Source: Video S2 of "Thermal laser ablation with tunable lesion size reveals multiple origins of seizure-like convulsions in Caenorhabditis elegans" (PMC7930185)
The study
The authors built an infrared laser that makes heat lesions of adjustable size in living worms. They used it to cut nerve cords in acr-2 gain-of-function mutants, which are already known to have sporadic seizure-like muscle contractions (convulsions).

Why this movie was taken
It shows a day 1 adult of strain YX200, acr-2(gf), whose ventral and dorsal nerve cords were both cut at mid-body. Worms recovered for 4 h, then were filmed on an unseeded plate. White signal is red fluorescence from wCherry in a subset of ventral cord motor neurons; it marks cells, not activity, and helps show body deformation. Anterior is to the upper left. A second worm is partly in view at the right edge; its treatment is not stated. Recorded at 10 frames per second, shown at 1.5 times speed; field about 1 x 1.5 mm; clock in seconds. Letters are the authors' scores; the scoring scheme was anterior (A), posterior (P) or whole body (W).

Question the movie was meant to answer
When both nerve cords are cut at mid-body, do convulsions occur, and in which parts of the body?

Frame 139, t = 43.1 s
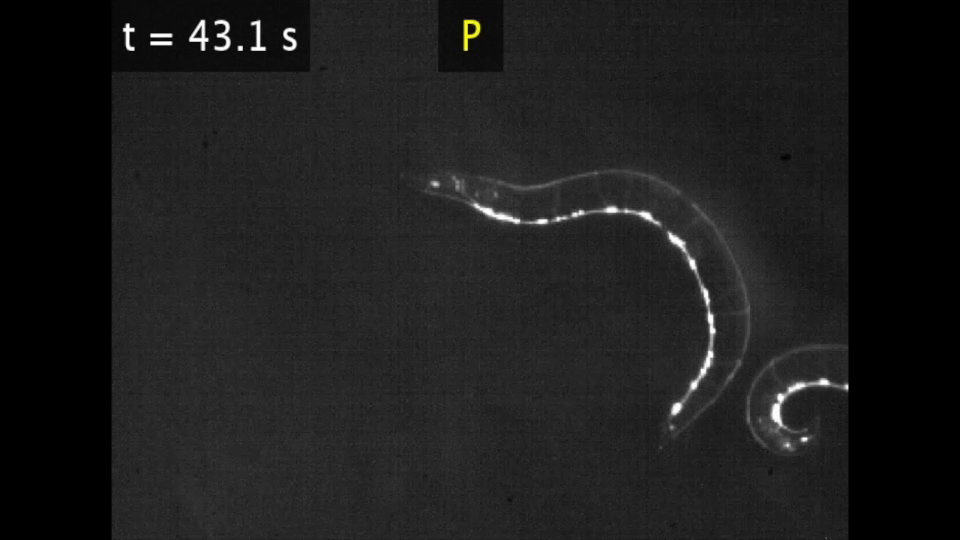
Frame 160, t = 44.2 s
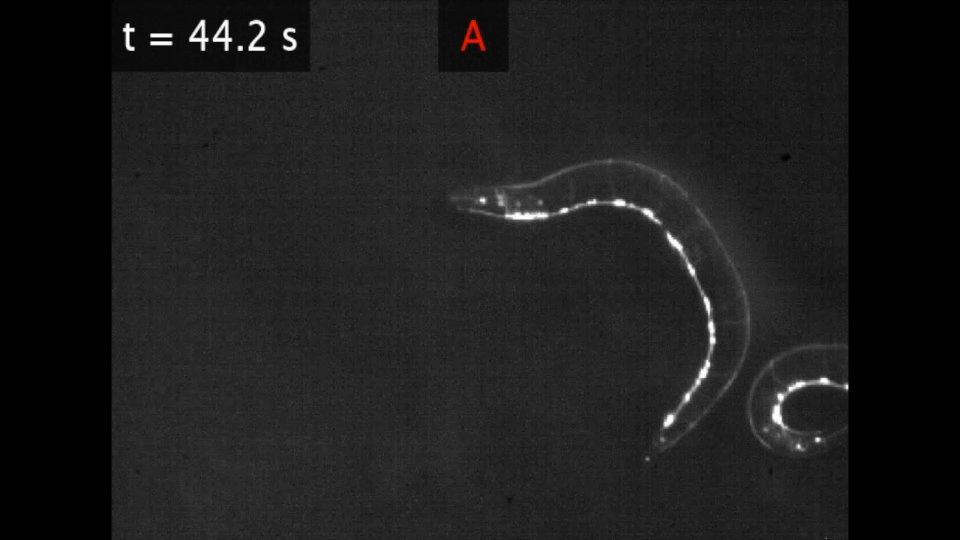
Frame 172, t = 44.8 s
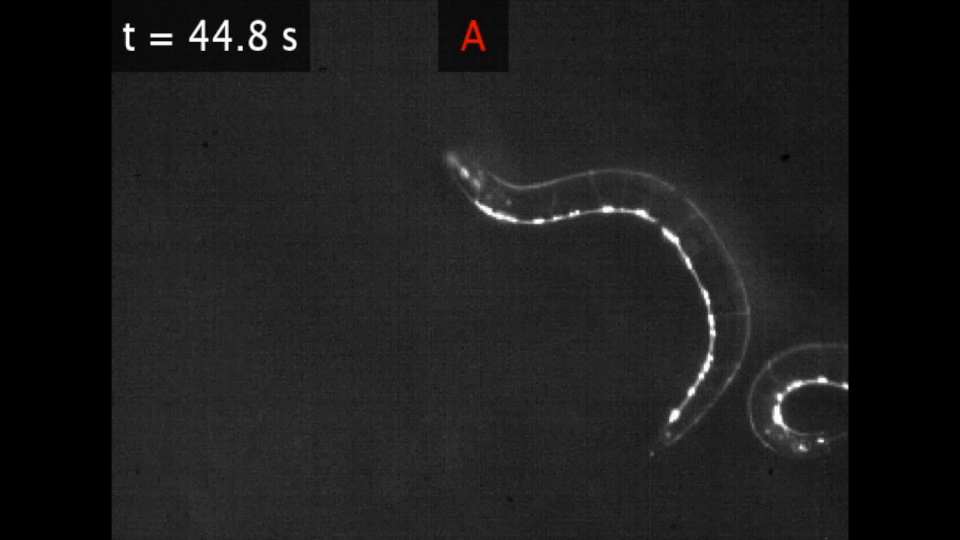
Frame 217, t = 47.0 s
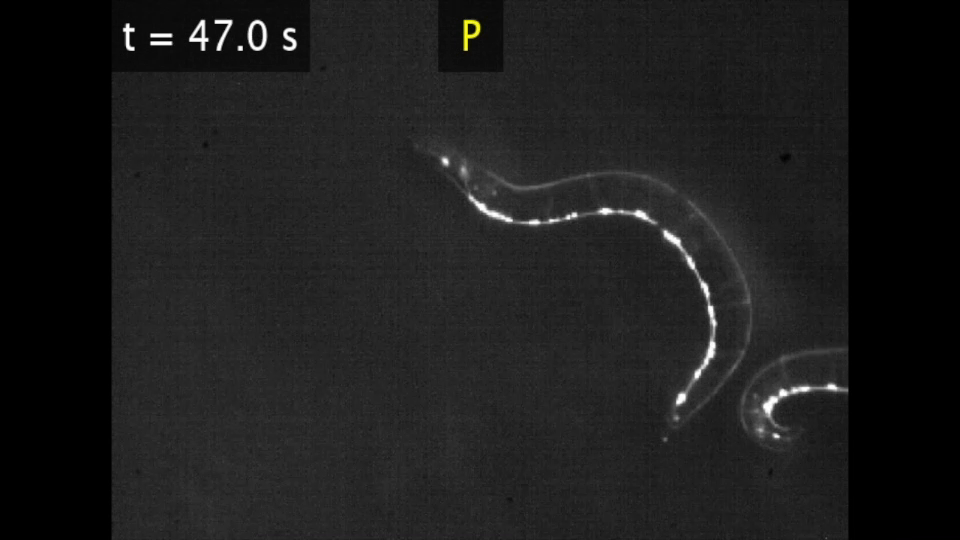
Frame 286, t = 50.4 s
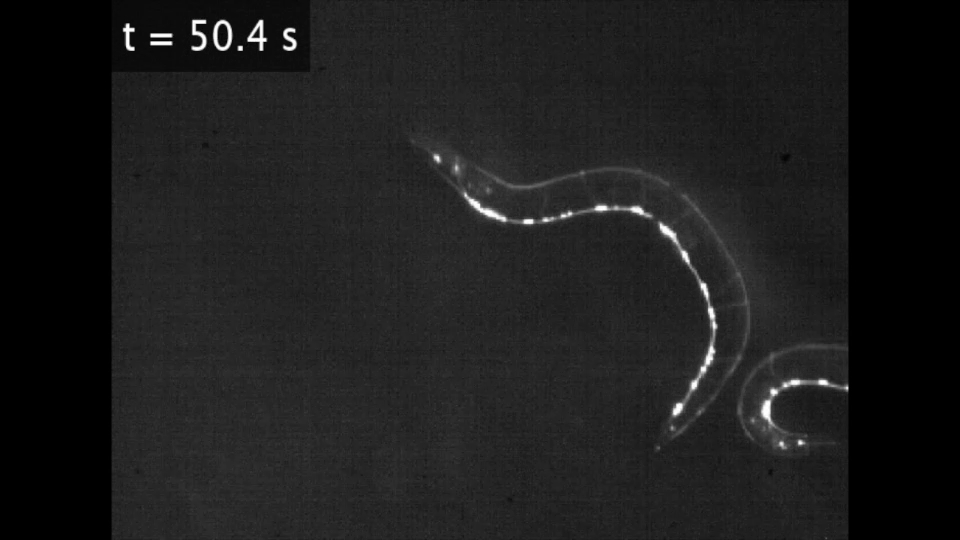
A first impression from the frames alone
Posterior bursts run as a near-regular 4 s rhythm, pass through one anterior convulsion without resetting, then change regime around a second. The first eight posterior onsets are 3.0-4.5 s apart (mean about 3.9 s), more clock-like than the word 'sporadic' suggests. The anterior convulsion at 43.8 s leaves the rhythm intact: the surrounding posterior interval is 3.7 s. The next beat would have been due near 69.7 s, but the anterior began its largest convulsion at about 69.5 s and the posterior skipped it. Later intervals were 11.4, 6.8 and 8.1 s. Inference: the posterior cord may hold its own slow burst generator, and the large anterior event may have suppressed it mechanically or through spared fibres. Coincidence or fatigue could also explain the change.

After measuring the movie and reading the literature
Tail convulsions: a brief regular run, not a clock
In one worm with both nerve cords cut, the back half convulsed about every 4 seconds for half a minute and then became slower and irregular; the paper's longer record of this worm and six other lesioned worms gives little support for a lasting clock or for a reset by the front half.

The first reader's event times are right. I tracked ventral-cord neurons as length markers: 11 of 11 scored posterior events are real shortenings of 5-13%. The first seven intervals average 3.9 s with CV 0.13; the next three are 11.6, 6.7 and 8.1 s. An anterior convulsion at 43.7 s fell inside one ordinary interval, and the largest began about 69.5 s, when the next posterior beat would have been due.

The reading goes too far. The change began in the rear itself: its 65.7 s burst was the largest and slowest to relax, and the rear was still short at 69.5 s. The 8.1 s pause from 84.0 s holds no anterior event. "Without resetting" rests on one anterior event in one interval; the phase-response test it needs cannot be run here.

The paper holds a longer record. Row 9 of the double-lesion block in Fig 3B matches 11 of 11 posterior times within 0.25 s. Over about 148 s this rear half was silent for 9.9 s, made the regular run, then fired at 3.4-11.9 s. Only 1 of 16 windows of seven intervals is that regular (shuffle p=0.02, picked after seeing it).

Six other lesioned worms went against a general rule, including one I first favoured. Their shortest intervals go down to 2.0 s, and in the five with enough events CV is 0.61-0.77. One (row 4) has a run of about 6 s with CV 0.15, but shuffling gives that in 18% of cases; none of the five passes.

Suppression by the front is neither shown nor excluded. Intervals with an anterior event are longer (7.7 against 4.6 s), but long intervals catch more events; shifted times give p=0.07 for that, 0.055 for few posterior events within 4 s, and 0.16-0.62 for shorter windows and the delay to the next burst. Larger bursts preceded longer pauses (rho 0.85, n=10), but this mainly separates the early and late epochs (within epochs p=0.07). The neighbour's head touched the tail at about 52-60 s, when the two shortest intervals ended.

Inference, mechanism untested: a cut-off rear circuit that fires at a threshold, with a few seconds' recovery and a drifting rate, gives such runs. This is close to the authors' own threshold model. Rhythm behind a cord cut is known for undulation (PMC5780042). What is new is only the interval analysis: a real, brief, near-regular run in one worm.

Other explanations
1. Lasting posterior clock, not reset by the front (about 12%). For: CV 0.13 over 7 intervals. Against: regular in 1 of 16 windows of this worm's own record; 0 of 5 other worms pass. "No reset" rests on 1 anterior event in 1 interval; a phase-response test is needed and cannot be run.

2. The large anterior convulsion suppressed the rear (about 13%). For: it began at the due time; intervals with an A average 7.7 s (n=10) against 4.6 s (n=12). Against: long intervals catch more A events. With circularly shifted A times p=0.07 for the difference and 0.38 for the A-to-next-P delay; P counts in the 4 s after A are low (5 against 8.1 expected, p=0.055) but not at 1.5, 2 or 3 s (p=0.16-0.62). Borderline, so not excluded. The rear was still contracted before the ramp, and 84.0-92.1 s is long with no A.

Seen apart from this: the segment next to the lesion stretches during events on either side, and the rear lengthened during the 43.7 and 79.1 s anterior events. It was already relaxing then, so passive pull is likely but not proven; at 76.0 s it did not lengthen.

3. Touch by the neighbour at about 52-60 s (about 8%). For: the two shortest intervals (3.1, 3.3 s) end at 53.7 and 57.0 s, during contact. Against: 3.7-4.2 s spacing was there before contact. It cannot be separated in one movie.

4. Fatigue (about 5%). Against: later bursts were as large (11.5-12%), and later intervals fell to 3.4 s.

5. Scoring or editing artefact (about 2%): 11 of 11 events are in the tracked lengths, and I saw no splice.

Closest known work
Nearest: PMC7930185 (opened, source) plots these same event times and proposes threshold firing. Left as new: interval statistics only.
PMC5780042 (opened, passages): same group; after cutting VNC and DNC, mid-body and tail still make rhythmic bending waves, needing B motor neurons. Same: an isolated posterior cord can be rhythmic. Differs: undulation, not convulsion.
PMC5780044 (opened, passages): A motor neurons burst without premotor interneurons at about 90 s intervals, bursts 2-3 s. Differs: neurons and time scale.
PMC8966088 (opened, passages): types of those bursts.
PMC2787625 (opened, passages): acr-2(n2420) convulses 9±1 per min; rate only in the passages read.
PMC3642046 (opened, passages): convulsion frequency; no intervals found.
PMC8560089 (abstract only): relaxation oscillator in normal head bending.

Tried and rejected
A general 3 s minimum interval, which my first draft favoured: rejected by rows 3, 4, 8 and 10. Amplitude-to-pause rule: weak once epochs are separated. Half-recovery against next interval: not significant (rho 0.40, p=0.25). Burst size against previous interval: rho 0.64, p=0.047, unplanned. Anterior suppression: borderline to null. First tracker drifted and the tail-tip track failed; neither was used. A spacing measure on Video S1 was noisy off-field. Figure pixels were not available to scripts. Rows 1, 5, 6 and 11-14 of the block were not measured. Searches on convulsion rhythm found no interval study of acr-2(gf).

